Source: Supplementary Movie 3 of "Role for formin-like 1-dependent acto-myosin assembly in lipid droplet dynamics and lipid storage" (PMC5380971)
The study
The authors study lipid droplets, the cell's fat-storage organelles, in cultured human osteosarcoma cells (U2OS). Droplets can cluster, fuse and separate. The authors ask whether actin and actin-binding proteins found with droplets have a role in their behaviour and in fat storage.

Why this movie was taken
To film actin and lipid droplets together in a living cell. Cells were transfected with BFP-actin (fluorescently tagged actin, shown in green) and given 400 µM oleic acid overnight, which loads them with fat. Droplets were stained with LipidTOX deep red (shown in red). No gene was silenced and no inhibitor is mentioned. Live Airyscan superresolution microscopy, one image per second; the printed clock runs from 0 to 7 s. Scale bar 1 µm. Left panel: merged colours. Right panel: one channel in grey, probably the droplets (not stated). The authors' arrow (left) marks a site of interest in the actin signal; their arrowheads (right) mark droplets to follow.

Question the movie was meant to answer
How do the actin signal and the marked lipid droplets behave relative to each other over these few seconds?

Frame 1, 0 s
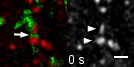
A U2OS cell fed oleic acid overnight esterifies it into triglyceride and stores it in lipid droplets, each an oil core enclosed by a phospholipid monolayer that carries proteins. Droplets can meet and stay clustered, merge, or come apart, and those outcomes affect how much surface is available to lipases and lipid-transfer machinery. Actin filaments could push, pull, tether or separate droplets, since they assemble and turn over within seconds and serve as tracks for myosin motors. With no gene silenced and no inhibitor mentioned, this movie asks whether local actin and droplet behaviour change together.

At the start, two marked LipidTOX-stained droplets lie end to end, very close but still distinguishable, with a small BFP-actin patch at the narrow junction between them. A larger, branched actin structure reaches down beside the upper droplet, so the junctional patch may be its extension. BFP-actin also labels monomers, but such concentrated patches are probably filamentous. The lower droplet is compact, about 0.6 µm across; the upper is thin and elongated. Surface tension should round a free droplet, so the upper one may be under pull, moving during the scan, or several unresolved droplets. One frame cannot tell whether this pair is joining, separating or merely neighbouring.

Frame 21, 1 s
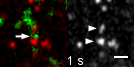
The actin between the two marked droplets is being rearranged within a single second, while the droplets stay separate. The BFP-actin that lay as an even band across the junction is now concentrated in a much brighter spot on one side, against the top of the lower droplet. The other side of the band loses only about a quarter of its signal, and the junction as a whole gains about a quarter while BFP-actin elsewhere fades, so a patch merely sliding sideways does not account for it. New filament assembly could, as could actin shifting into focus. The larger structure above is also changing: its side arm now looks cut off from the trunk, and the trunk partly overlaps the upper droplet, which remains elongated.

The lower droplet sits slightly farther from its partner, by less than 0.1 µm. Unmarked neighbours moved 0.1 to 0.2 µm, so ordinary jostling explains this shift as well as an actin push would. If actin is driving the droplets apart, the gap should keep widening while actin remains in it.

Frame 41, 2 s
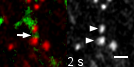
The junctional actin has loosened while the two droplets stay apart, so the separation predicted from an actin push does not appear in this second. The bright BFP-actin spot has faded to a diffuse patch still spanning the gap and touching the lower droplet. The junction loses about two fifths of its signal while BFP-actin elsewhere hardly changes, so spreading alone is a poor explanation; filaments may have partly disassembled, or part of the patch left focus. The droplet centres are, if anything, slightly closer, by under 0.1 µm.

The upper droplet is now brighter and less elongated, as expected if it relaxed toward a sphere or moved into better focus; the trunk's actin still presses against its flank. The side arm is joined to the trunk again, so its apparent break was probably not lasting severing.

A lone unmarked droplet to the side of the lower one moved about 0.2 µm, whereas the marked pair barely shifted. That could mean actin is holding the pair in place, but one interval cannot distinguish tethering from chance.

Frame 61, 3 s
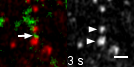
Actin at the junction has condensed again, and the two marked droplets still neither merge nor move apart. The diffuse BFP-actin of the last second is now a bright, compact band lying against the top of the lower droplet, with a faint link toward the upper one. The junction holds about as much BFP-actin as before, only more concentrated, which favours filaments bundling or drawing together over net assembly, although a patch wavering in and out of focus could also change this way. Because actin has stayed in the gap in all four frames while changing form, I would guess at a persistent site whose filaments are continually rearranged.

The tethering idea gains some support: three unmarked neighbours shifted roughly 0.2 to 0.3 µm, while each marked droplet moved less than 0.1 µm and their spacing hardly changed. The pair could instead be held by other contacts, such as the ER. The upper droplet is smaller and rounder, still flanked by the trunk, which argues somewhat against sustained stretching. The side arm looks detached again, so that connection remains uncertain.

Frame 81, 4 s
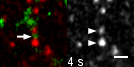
The two marked droplets shift together. Each moves about 0.1 µm in roughly the same direction, away from the actin trunk, and their centres stay roughly 0.85 µm apart, so they neither fuse nor clearly separate. The trunk itself stays put, so this is not drift of the whole field. It qualifies the earlier idea that actin holds the pair in place, but does not show that the droplets are linked: the nearest unmarked droplet on the trunk side and the cluster beside the pair move a similar distance the same way, while a lone droplet to the side barely moves. Local cytoplasm may be carrying them all.

The junctional BFP-actin has loosened again, from a bright band into a dimmer patch that fills the gap. A second cycle of condensing and spreading fits filament rearrangement at a lasting site, though focus wavering still could explain it. The lower droplet's core brightens and its edge tapers toward the gap, but its total LipidTOX signal does not measurably rise, while the upper droplet loses about a fifth. Lipid transfer between them therefore gets no support, although the brightest core is at the top of the display range; a change in depth is likelier. The side arm again looks joined to the trunk.

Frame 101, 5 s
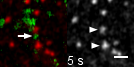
The marked pair now comes apart, the first clear change in their spacing. The lower droplet moves nearly 0.3 µm away while the upper one shifts only about 0.1 µm, so their centres go from roughly 0.85 to 1.15 µm apart. BFP-actin stays in the widening gap and draws in from a loose patch to a compact spot without gaining total signal. Actin in a gap that widens is what a push predicts, yet the spot barely moves and a space of about 0.2 µm now separates it from the lower droplet. Actin may have given a brief push, or released a hold, while a motor or cytoplasmic flow carried the droplet off. The lower droplet also loses about a third of its LipidTOX signal, so it is probably moving in depth as well.

The tethering idea is weaker now, at least for a rigid link. The actin trunk stays still and the lone droplet to the side hardly moves, but ordinary jostling remains possible, because the nearest droplet on the trunk side shifts about 0.15 µm the same way. The lower droplet still tapers toward the gap, perhaps from residual attachment or motion during the scan. A nearby elongated droplet signal now resolves into several spots, through separation or a focus change.

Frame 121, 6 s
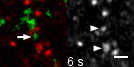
The marked droplets keep separating: their centres go from roughly 1.15 to 1.3 µm apart, so the last second was not a single jostle. The lower droplet moves about 0.15 µm farther in the same general direction as before, while the upper one hardly shifts. Neighbouring droplets moved about 0.1 µm, so chance is less likely but not excluded.

BFP-actin remains between them, about as bright and as compact as a second ago and in almost the same place. It stays near the upper droplet, leaving a clear space of about 0.4 µm before the lower one. The droplet is thus leaving a stationary actin site. Direct pushing by this patch looks unlikely now, unless sparse filaments too faint to see bridge the space. An earlier push, a released hold, or a motor or cytoplasmic flow acting on the lower droplet fits better.

The lower droplet has lost its taper toward the junction, which weakens the idea of residual attachment. A faint second LipidTOX spot appears beside the upper droplet, which becomes smaller and loses about a third of its own signal. That fits a previously unresolved partner coming apart from it, but a new droplet entering focus as the old one leaves would look the same; fission is not established.

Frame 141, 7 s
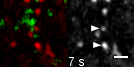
The separation pauses and partly reverses: the lower droplet moves about 0.15 µm back toward its partner, taking their centres from roughly 1.3 to 1.2 µm apart. They still end well beyond the roughly 0.85 to 0.9 µm they kept through 4 s. The nearest unmarked droplet on the trunk side shifts a similar distance the same way, but the upper marked droplet and the lone droplet to the side stay almost still, so a shared cytoplasmic movement is only a partial explanation. A steady one-way motor pull looks less likely.

The junctional BFP-actin drops to about half while actin elsewhere hardly changes, so the loss is local. It has kept its place as the droplets changed around it, and now touches neither marked droplet. Its filaments may be disassembling after the pair parted, but earlier dimming was reversible. The second LipidTOX spot is now brighter and distinct, with the trunk's tip reaching between it and the upper droplet, which has dimmed and shrunk further. Together the two hold about as much LipidTOX signal as the upper droplet did alone at 5 s, so they may be an unresolved pair that has come apart; a droplet entering focus is not excluded.

Overall, actin occupied the junction before and during separation, consistent with a role in parting droplets, but this single pair cannot show that actin caused it.

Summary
Fat-loaded U2OS cells store triglyceride in lipid droplets, whose contacts can lead to clustering, fusion or parting. Actin filaments could influence these outcomes by pushing, tethering or carrying myosin. Here a small BFP-actin patch, perhaps an extension of a larger branched structure, lay in the junction between two marked droplets from 0 s. Through 4 s the droplets stayed roughly 0.85 to 0.9 µm apart, centre to centre, without merging, and shifted together with some neighbours between 3 and 4 s. Meanwhile the patch gained signal on one side at 1 s, loosened at 2 s, condensed at 3 s without clear net gain and loosened again at 4 s, probably through filament assembly, loss and bundling, though focus changes could contribute. Between 4 and 5 s the lower droplet moved off, dimming by about a third, while the patch drew into a compact spot. Spacing reached about 1.15 µm at 5 s and 1.3 µm at 6 s, then fell to about 1.2 µm at 7 s. The actin stayed almost in place, held its brightness at 6 s and fell to about half at 7 s. A second LipidTOX spot appeared beside the upper droplet at 6 s and became distinct at 7 s.

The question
The movie answers partly. It clearly shows BFP-actin between the marked droplets before they part (0 to 4 s), in the gap as spacing increases (5 to 6 s), and still there, at about half strength, at 7 s. The droplets do not fuse, and they end farther apart than they began. The actin trunk stays put, so the parting is not drift of the field. This fits a role for actin in separating droplets. It does not establish cause: the patch itself hardly moves and leaves a clear space of about 0.4 µm before the lower droplet by 6 s, neighbours move by comparable amounts in several intervals, and focus can alter both signals. BFP-actin elsewhere in the field also fades by about two fifths over the movie, probably through bleaching, so only changes that outpace this (the gain at 1 s, the losses at 2 and 7 s) are clearly local. One pair over eight frames, without actin inhibition, cannot distinguish a push, a released tether or unrelated transport.

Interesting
A small BFP-actin signal also lies on the lower droplet's far side. It is clear at 0 and 1 s and weaker at 2 s; from 3 s on it cannot be told from scattered background specks. Actin might hold the droplet from there, and its fading before the droplet moves off would suit a released hold, but that is a guess, and bleaching may contribute. Faster volumetric imaging with a myosin II label, with and without blebbistatin, would test this.

The unmarked cluster nearby changes from two lobes (0 s) to separate spots (5 s) and a forked shape (7 s), with no obvious actin among them. Droplets may rearrange without local filaments, or a focus change may mimic it. Confidence is low. Volumetric tracking with and without latrunculin would help.

The new spot beside the upper droplet, with the actin trunk's tip reaching between the two by 7 s, could be a second parting event. The upper droplet falls to about half its 5 s signal as the spot brightens, and together they roughly keep that earlier total, as expected if an unresolved pair came apart. Opposite focus changes could mimic this. The spot is probably real, its origin unknown. Volumetric imaging with a droplet-coat marker such as a perilipin could decide.

